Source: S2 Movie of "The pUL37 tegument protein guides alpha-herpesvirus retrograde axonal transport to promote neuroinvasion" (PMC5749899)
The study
The authors mutate a surface region (R2) of pUL37, a protein of the layer between capsid and envelope, in pseudorabies virus (PRV) and herpes simplex virus 1, and test what this does to infection of cultured cells, neurons and animals.

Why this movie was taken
It shows example raw recordings from an assay of which virion proteins are present on capsids in axons. Cultured chick embryo dorsal root ganglion explants were infected with dual-fluorescent PRV and filmed live by fluorescence microscopy at 3–4 h post infection. Left box: PRV-GS6032, with gD-GFP (an envelope protein). Right box: PRV-GS6131, with pUL37-GFP. In each box the top image is pUL25/mCherry (capsids, shown orange-red) and the bottom image is the GFP-tagged protein (green). Channels were captured alternately, 100 ms exposure each, so paired images are not exactly simultaneous. The text available does not say whether these two strains carry the R2 mutation. No clock or scale bar; frame interval not given. Short clips, meant to be looped.

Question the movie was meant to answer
For each tagged protein, does green signal accompany individual capsids in axons, or not?

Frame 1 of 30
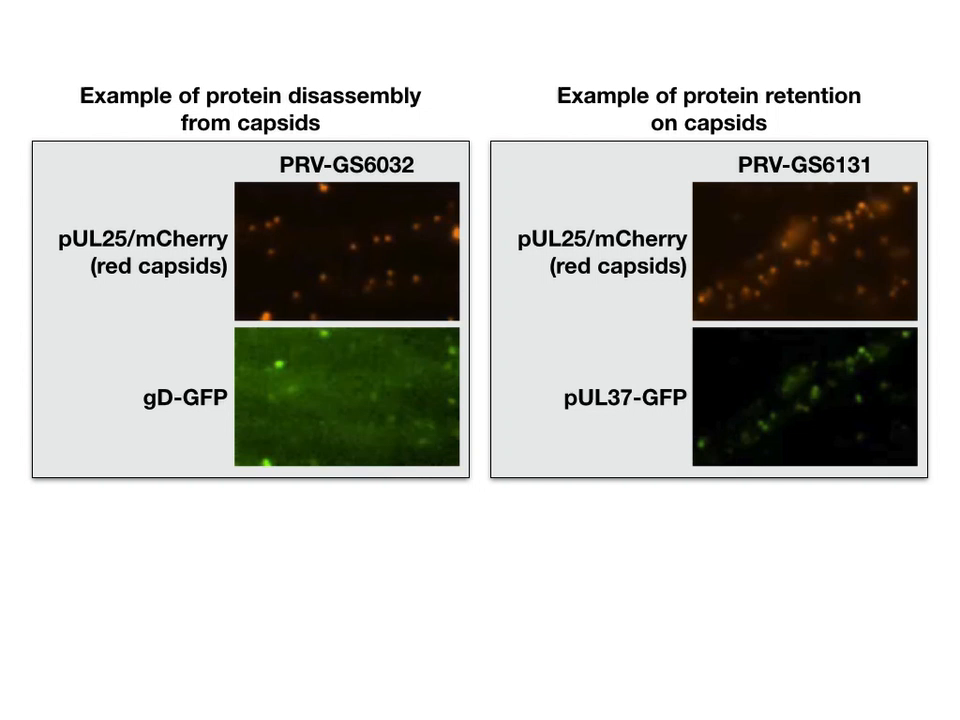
Sensory axons from the chick ganglia are being invaded by pseudorabies virus, each particle a DNA-filled capsid wrapped in tegument and envelope. From other work, fusion with the axon's plasma membrane leaves envelope proteins such as gD at the surface and sheds much of the outer tegument, while the inner tegument proteins pUL36 and pUL37 stay on the capsid. pUL36 engages dynein, and the capsid travels along microtubules toward the nucleus in the ganglion. The assay asks which proteins remain aboard: pUL25/mCherry marks capsids, and GFP reports gD or pUL37. At 3–4 h, these capsids are probably incoming rather than progeny.

In the gD-GFP virus, most capsids have no distinct gD partner, as expected once the envelope is gone. A few bright spots carry both signals and are probably intact virions, bound outside or not yet fused. The diffuse gD-channel haze could include gD in membrane or background.

In the pUL37-GFP virus, capsids crowd along an oblique tract, probably an axon bundle, and many have matching pUL37 spots. Some matches are dim or missing, perhaps through focus or weak signal. One still frame cannot tell moving capsids from stationary particles; shared movement would be the stronger test.

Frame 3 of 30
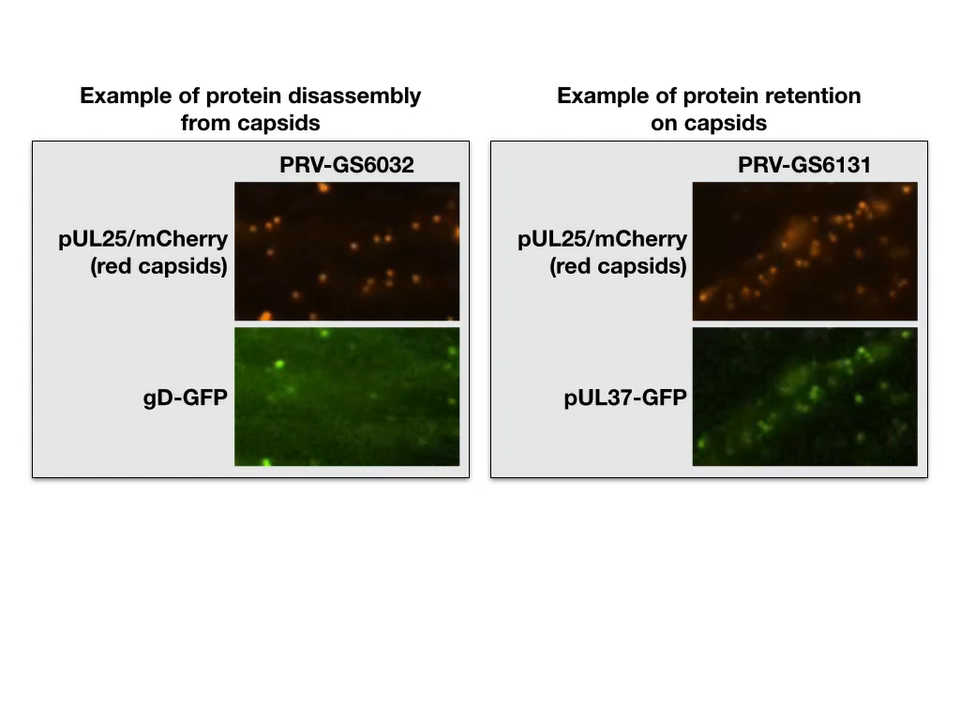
Most capsids hold their places in both infections over this interval, so no clear transport run is visible. They could be paused on microtubules, docked at their destination or still at the axon surface; without a frame interval, slow movement cannot be excluded.

In the pUL37-GFP virus, more capsids now show a pUL37 partner, including several away from the main tract whose partners were faint or missing before. The capsid pattern is almost unchanged and the whole pUL37 background brightens too, so this is probably better display of dim signal, not new pUL37 binding. It supports the earlier suspicion that weak signal hid some matches: each capsid carries a limited amount of pUL37, and retention was underestimated in the first frame.

In the gD-GFP virus, most capsids still lack a distinct gD spot, consistent with loss of the envelope at entry, while a few bright double-labelled particles persist as probable intact virions.

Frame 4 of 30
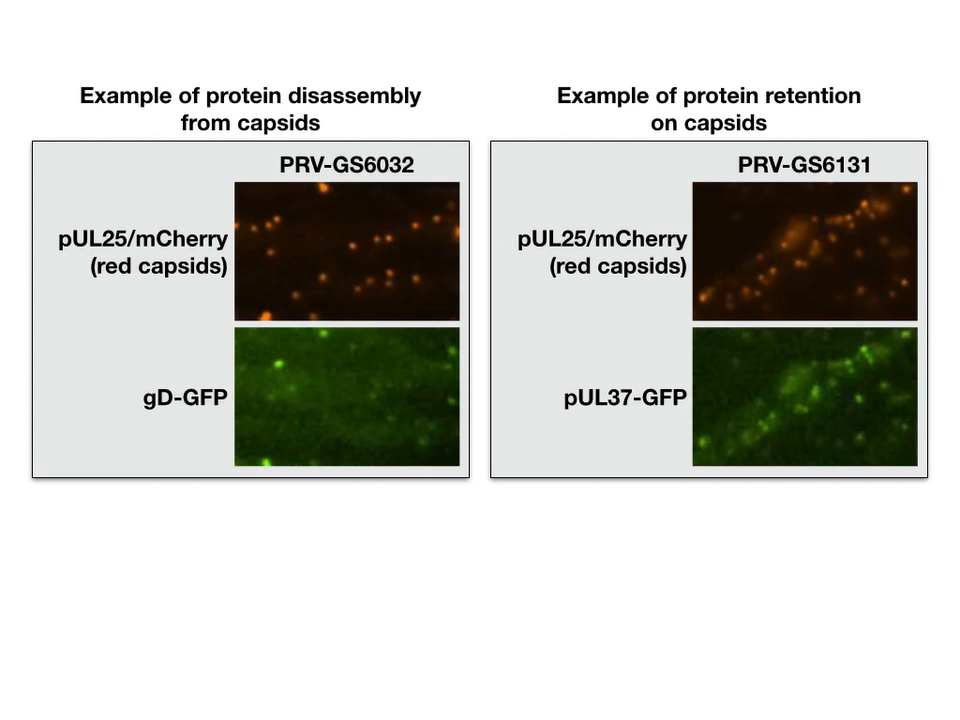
A few capsids now appear to be moving while most neighbours stay in place, the selective behaviour expected of motor transport rather than drift of the whole axon. In the gD-GFP virus, one member of a close pair in the lower part of the axon field has probably separated along the axon's direction, and another capsid has appeared at the field's edge. Neither has a distinct gD partner. A capsid that moves without gD supports entry with the envelope left behind more strongly than a stationary one, although one step cannot establish a sustained run or its direction relative to the ganglion.

In the pUL37-GFP virus, capsid signal in the upper tract is drawn out along the axons, with a fainter pUL37 streak alongside. This may be a capsid moving during exposure with pUL37 aboard, but crowded neighbours could blend similarly. Elsewhere pUL37 stays paired with stationary capsids; the general brightening again argues against new binding.

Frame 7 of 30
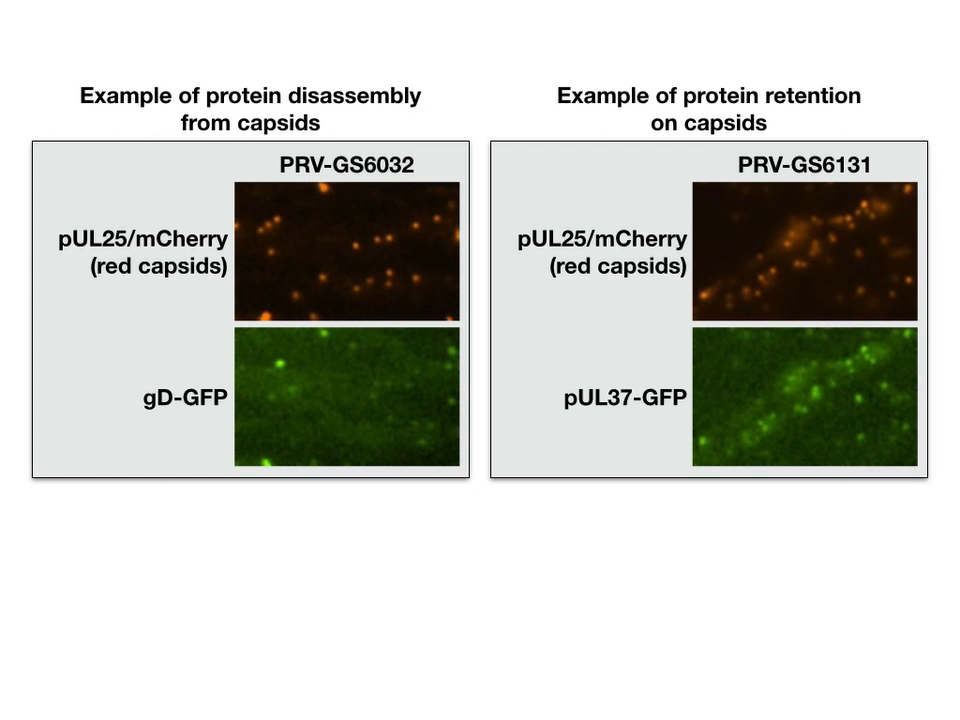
Most capsids remain in place, but a few take short steps while their neighbours stay still, which fits individual capsids being pulled along or jostled on the cytoskeleton rather than drift of the whole axon. In the gD-GFP virus, one capsid in the upper part of the field closes on a neighbouring pair, and another edges toward the next capsid along its axon. Neither has a distinct gD spot, so envelope loss holds for shifting capsids too. The steps are too short to show sustained dynein transport.

In the pUL37-GFP virus, a capsid off the main tract also shifts slightly, and a faint pUL37 spot appears to shift with it, more telling than static overlap if it continues. The drawn-out signal in the upper tract now separates into discrete capsids, some with pUL37 partners, so the earlier streak was more likely crowded neighbours than one fast capsid. pUL37 otherwise stays paired with stationary capsids, showing no visible shedding.

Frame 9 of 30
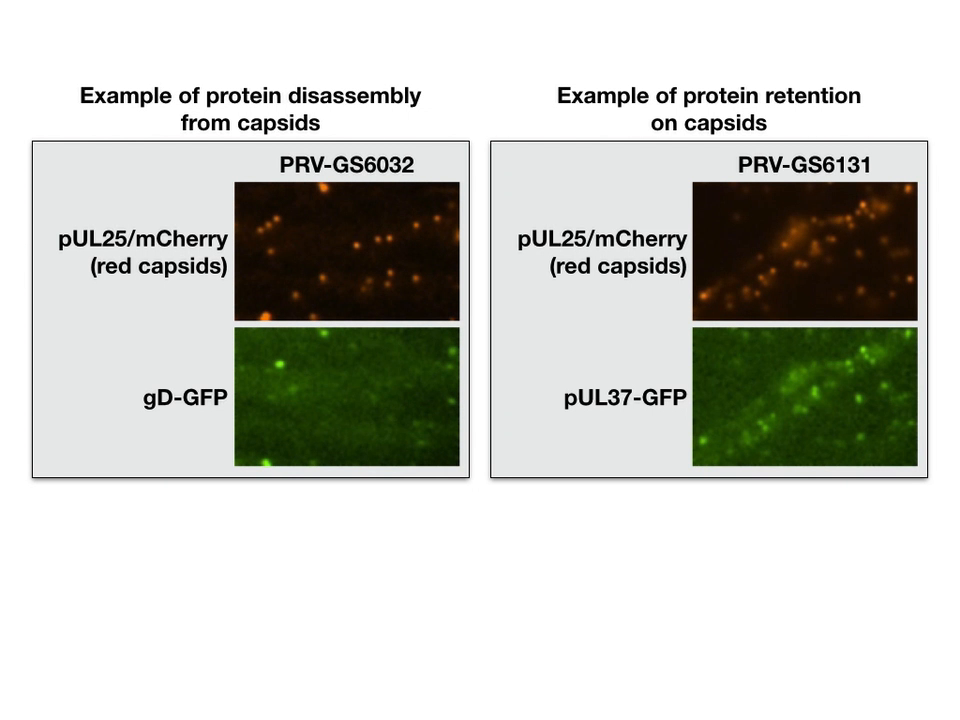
A small minority of capsids remain mobile within axons whose other capsids hold still, so local transport or jostling, rather than movement of the whole axon, still fits best. In the gD-GFP virus, one capsid in the lower group edges along the axon's direction toward its neighbour, and a capsid at the field's left edge disappears, having probably moved out of view or focus. Neither had a distinct gD partner, in keeping with an envelope already lost. The persistent bright gD spots stay fixed, as expected if they are unfused virions held at the surface.

In the pUL37-GFP virus, the capsid beside the tract that began to shift earlier moves a little further, and its pUL37 spot follows and comes to rest on it. pUL37 trails slightly while the pair moves, as expected when the two signals are exposed in turn, and the lag closes when the capsid stops. That shared displacement is better evidence than static overlap that pUL37 rides on the capsid, although the distance is far too short to call a run. The capsids and pUL37 partners along the tract keep nearly the same arrangement, with no sign of progressive release.

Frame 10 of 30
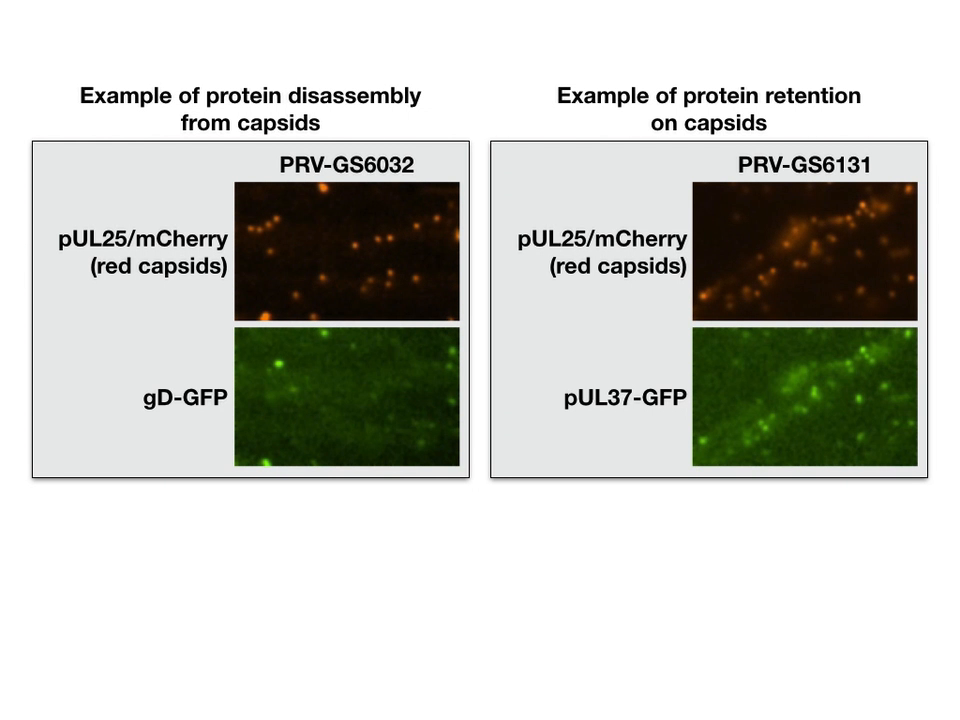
A capsid has most likely been carried along an axon in the gD-GFP virus, since the row of three near the left edge now has a fourth member at its outer end while the original three keep their places. Its spacing from a fixed row argues against the axon itself shifting, although a capsid rising into focus would look similar. It may be the one lost from that edge in the previous note. If so, it reversed direction, and in other work herpesvirus capsids do move both ways along microtubules (PMC2900298).

The newcomer has no distinct gD spot, so this capsid too has probably left its envelope behind. A bright gD spot does lie on or beside the capsid at the row's opposite end, and that stationary particle is probably an unfused virion.

With the pUL37-GFP virus, capsids and their pUL37 partners hold the same arrangement. The capsid beside the tract that moved earlier is nearly still, with its pUL37 spot directly on it.

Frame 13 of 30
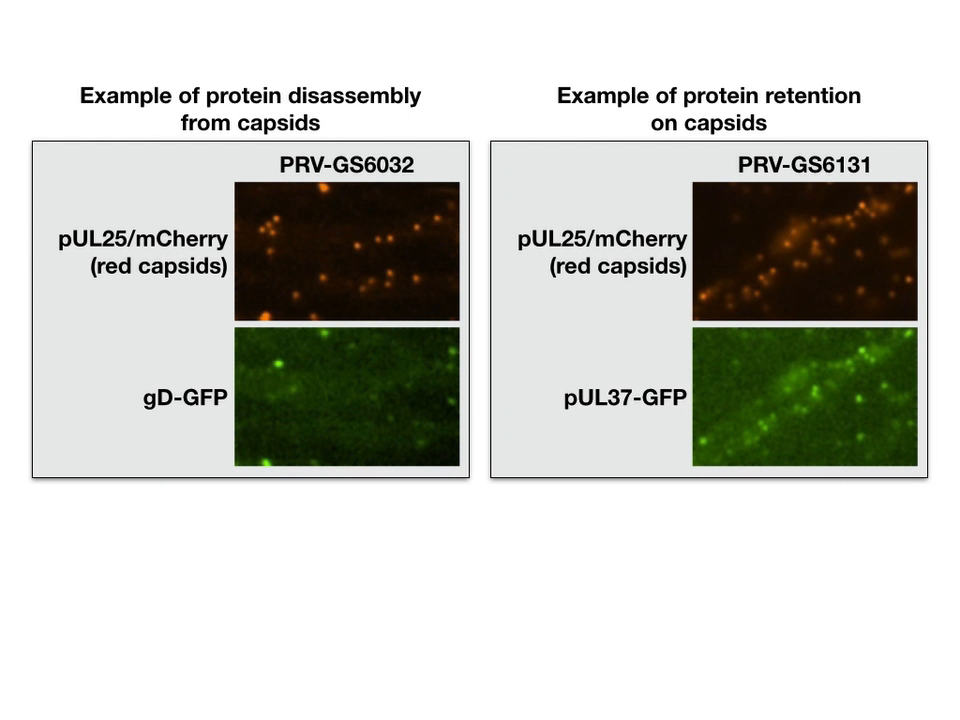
At least one capsid is now being carried through an axon, the clearest motor-like behaviour so far. In the gD-GFP virus, the outermost member of the row of four has closed on its neighbour, and a capsid then lies further along, just beside the row, while the two inner members hold their places. Either the newcomer passed its neighbour, probably on a parallel microtubule, or both advanced in turn. Movement in the same direction over successive frames weakens the earlier alternative that the newcomer merely rose into focus, although its direction relative to the ganglion, and hence dynein rather than kinesin, remains unproven.

No gD spot accompanies the displaced capsid, while the bright gD spot on the stationary neighbour stays fixed. That strengthens the case that transported capsids have shed their envelope. A capsid at the far edge also disappears, having left the field or focus.

In the pUL37-GFP virus, paired signals persist without a clear run, so retention during transport remains untested here.

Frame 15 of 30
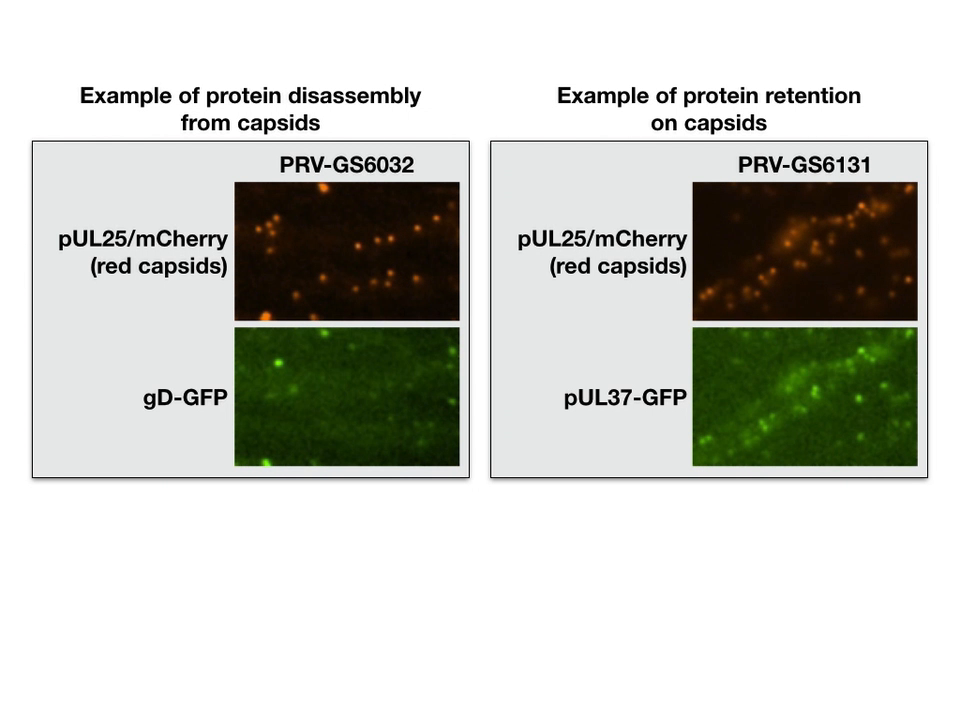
The clearest test so far of whether pUL37 stays with a shifting capsid comes from the pUL37-GFP virus. At the lower end of the tract, one bright capsid spot resolves into two capsids, and the single pUL37 spot there also becomes two, each dimmer. Two capsids that overlapped have probably separated along the axon, each with its own pUL37. This matched change supports retention more strongly than static overlap, though one short separation is not a transport run. Elsewhere the pairs hold.

In the gD-GFP virus, two neighbouring capsids in the lower group move apart and then stay put, while those around them remain still. Separate motors acting on each capsid probably explain this better than axon drift, but tethered jostling is possible. Neither carries a distinct gD spot. The outermost capsid of the row of four steps back outward, so the one-way advance suggested earlier now looks more like short back-and-forth movement.

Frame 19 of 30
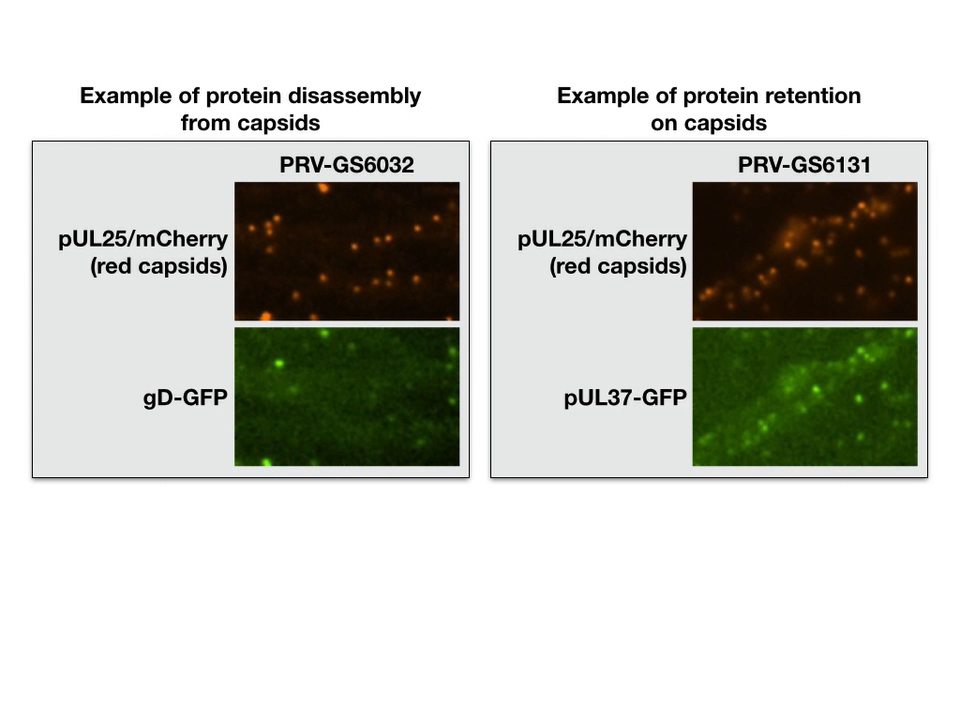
A capsid in the gD-GFP virus probably makes a short motor-driven step along the axon. The outermost member of the row of four keeps moving outward over several frames, then halts, while the capsid at the row's opposite end, with its bright gD spot, stays fixed. This is more persistent than pure jitter, but too short to call transport. The capsid beside the row slips outward and returns, better explained by tethering or opposing motors. The trailing capsid of the upper line also drops back from its pair and holds. None of these carries a distinct gD spot, so displaced capsids still look stripped of envelope.

In the pUL37-GFP virus, a bright capsid in the upper tract shifts a short way along it, away from its close neighbour, and its pUL37 spot shifts by the same amount. This is a second small displacement that the two share. At the lower end of the tract, the two pUL37 spots grow fainter and blurred, but each still lies on its own capsid, so the matched separation seen earlier stands. Focus, bleaching or noise is likelier than release, because pUL37 stays clear on other capsids.

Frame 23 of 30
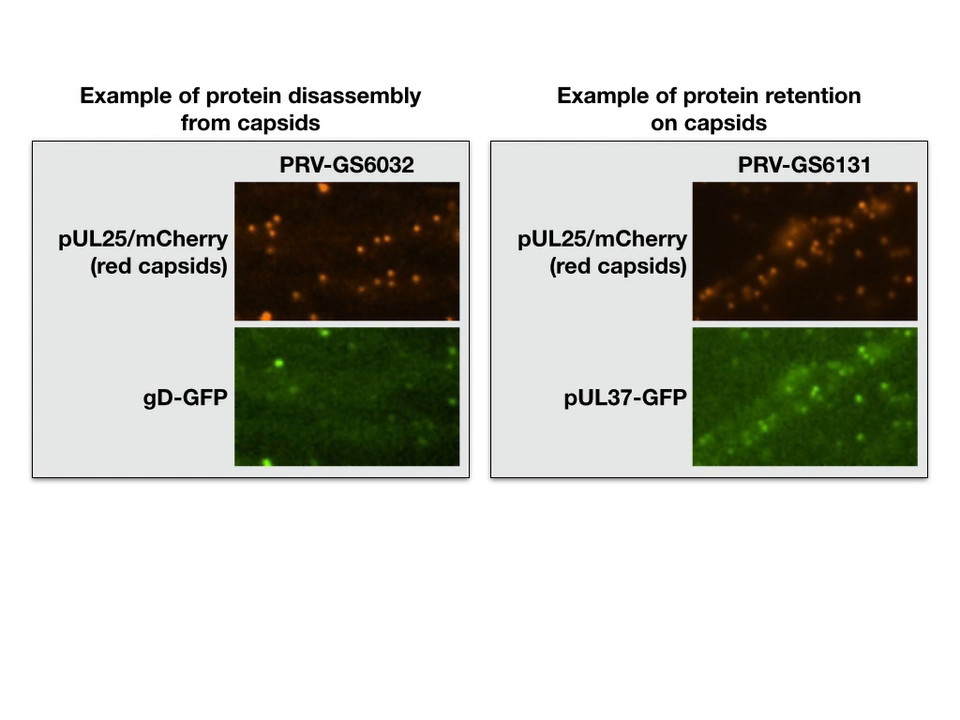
A capsid in the pUL37-GFP virus starts a clear run with pUL37 aboard, the first real test of retention during transport. The capsid that had edged along the upper tract leaves its place and moves down the tract in successive long steps, and a pUL37 spot moves with it. pUL37 lies slightly behind the capsid each time, as expected if the pUL37 image is taken first and the capsid has moved on before the next exposure. Steps longer than the capsid's own image, all in one direction, fit processive motor pulling far better than jostling. Whether they lead toward the ganglion is unknown. Ahead of it, the bright midtract pUL37 spot resolves into a close pair, matching two capsids. Another capsid and a nearby pUL37 spot flash up well off the tract, probably one fast particle crossing the focal plane.

Two capsids in the gD-GFP virus creep along their axons in the same direction, probably under slow or hindered motor pulling. The trailing capsid of the upper line regains the ground it lost and passes its earlier forward limit. One in the lower group holds at first and then closes on its neighbours. Neither has a distinct gD spot, while the bright gD spot on its fixed capsid stays put.

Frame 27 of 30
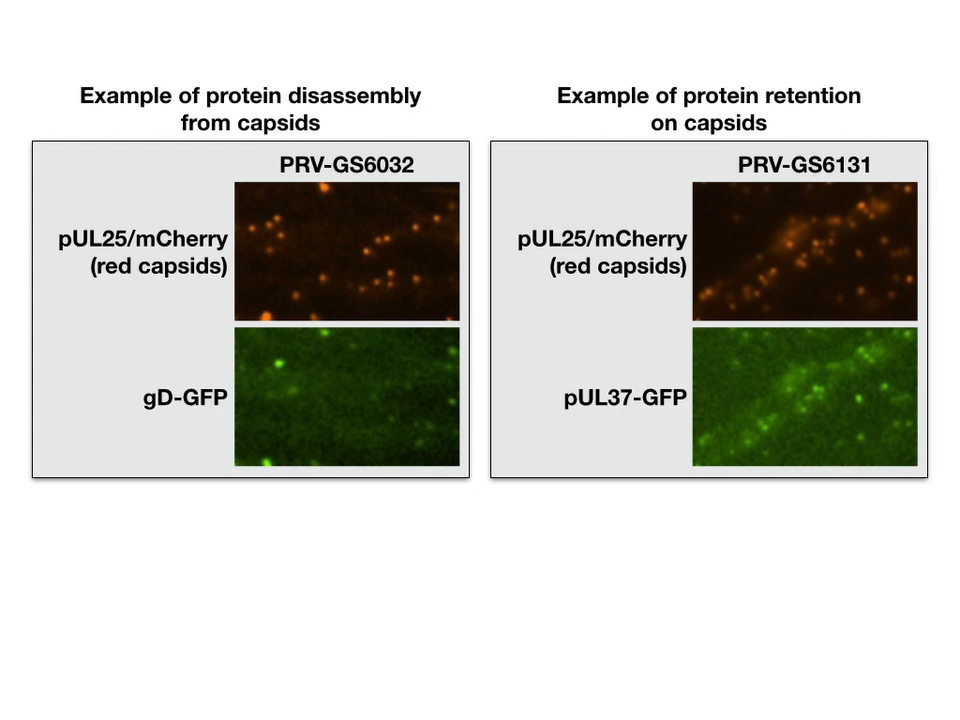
The running capsid of the pUL37-GFP virus reaches the midtract cluster with its pUL37 still aboard. Capsid and pUL37 advance together another step, then merge with the cluster, where the pUL37 spot becomes much brighter because two particles overlap. Just afterwards a capsid lies further down the tract with a pUL37 spot close behind, while a second pUL37 spot has separated to the opposite side of the cluster. The arriving capsid may have run straight through, or it may have stopped as a resident capsid left; crowding hides which. Either way, pUL37 accompanies capsids that are being transported, and departures to both sides suggest motors of opposite polarity at work. Off the tract, a sharp pUL37 spot appears for a moment without a sharp capsid, perhaps a fast particle caught in one exposure only.

In the gD-GFP virus, the pattern is still mostly parked capsids with occasional stepping. In the cluster that includes the bright gD spot, a capsid stays put at first, jumps away from its neighbours, then holds nearly that position. Later, the trailing capsid in the upper line resumes its approach after a pause. Stop-and-go displacement fits intermittent motor pulling, though a slipping tether could also produce a single jump. Neither carries a distinct gD spot, while the gD-bright particle stays fixed. The lower group is now still.

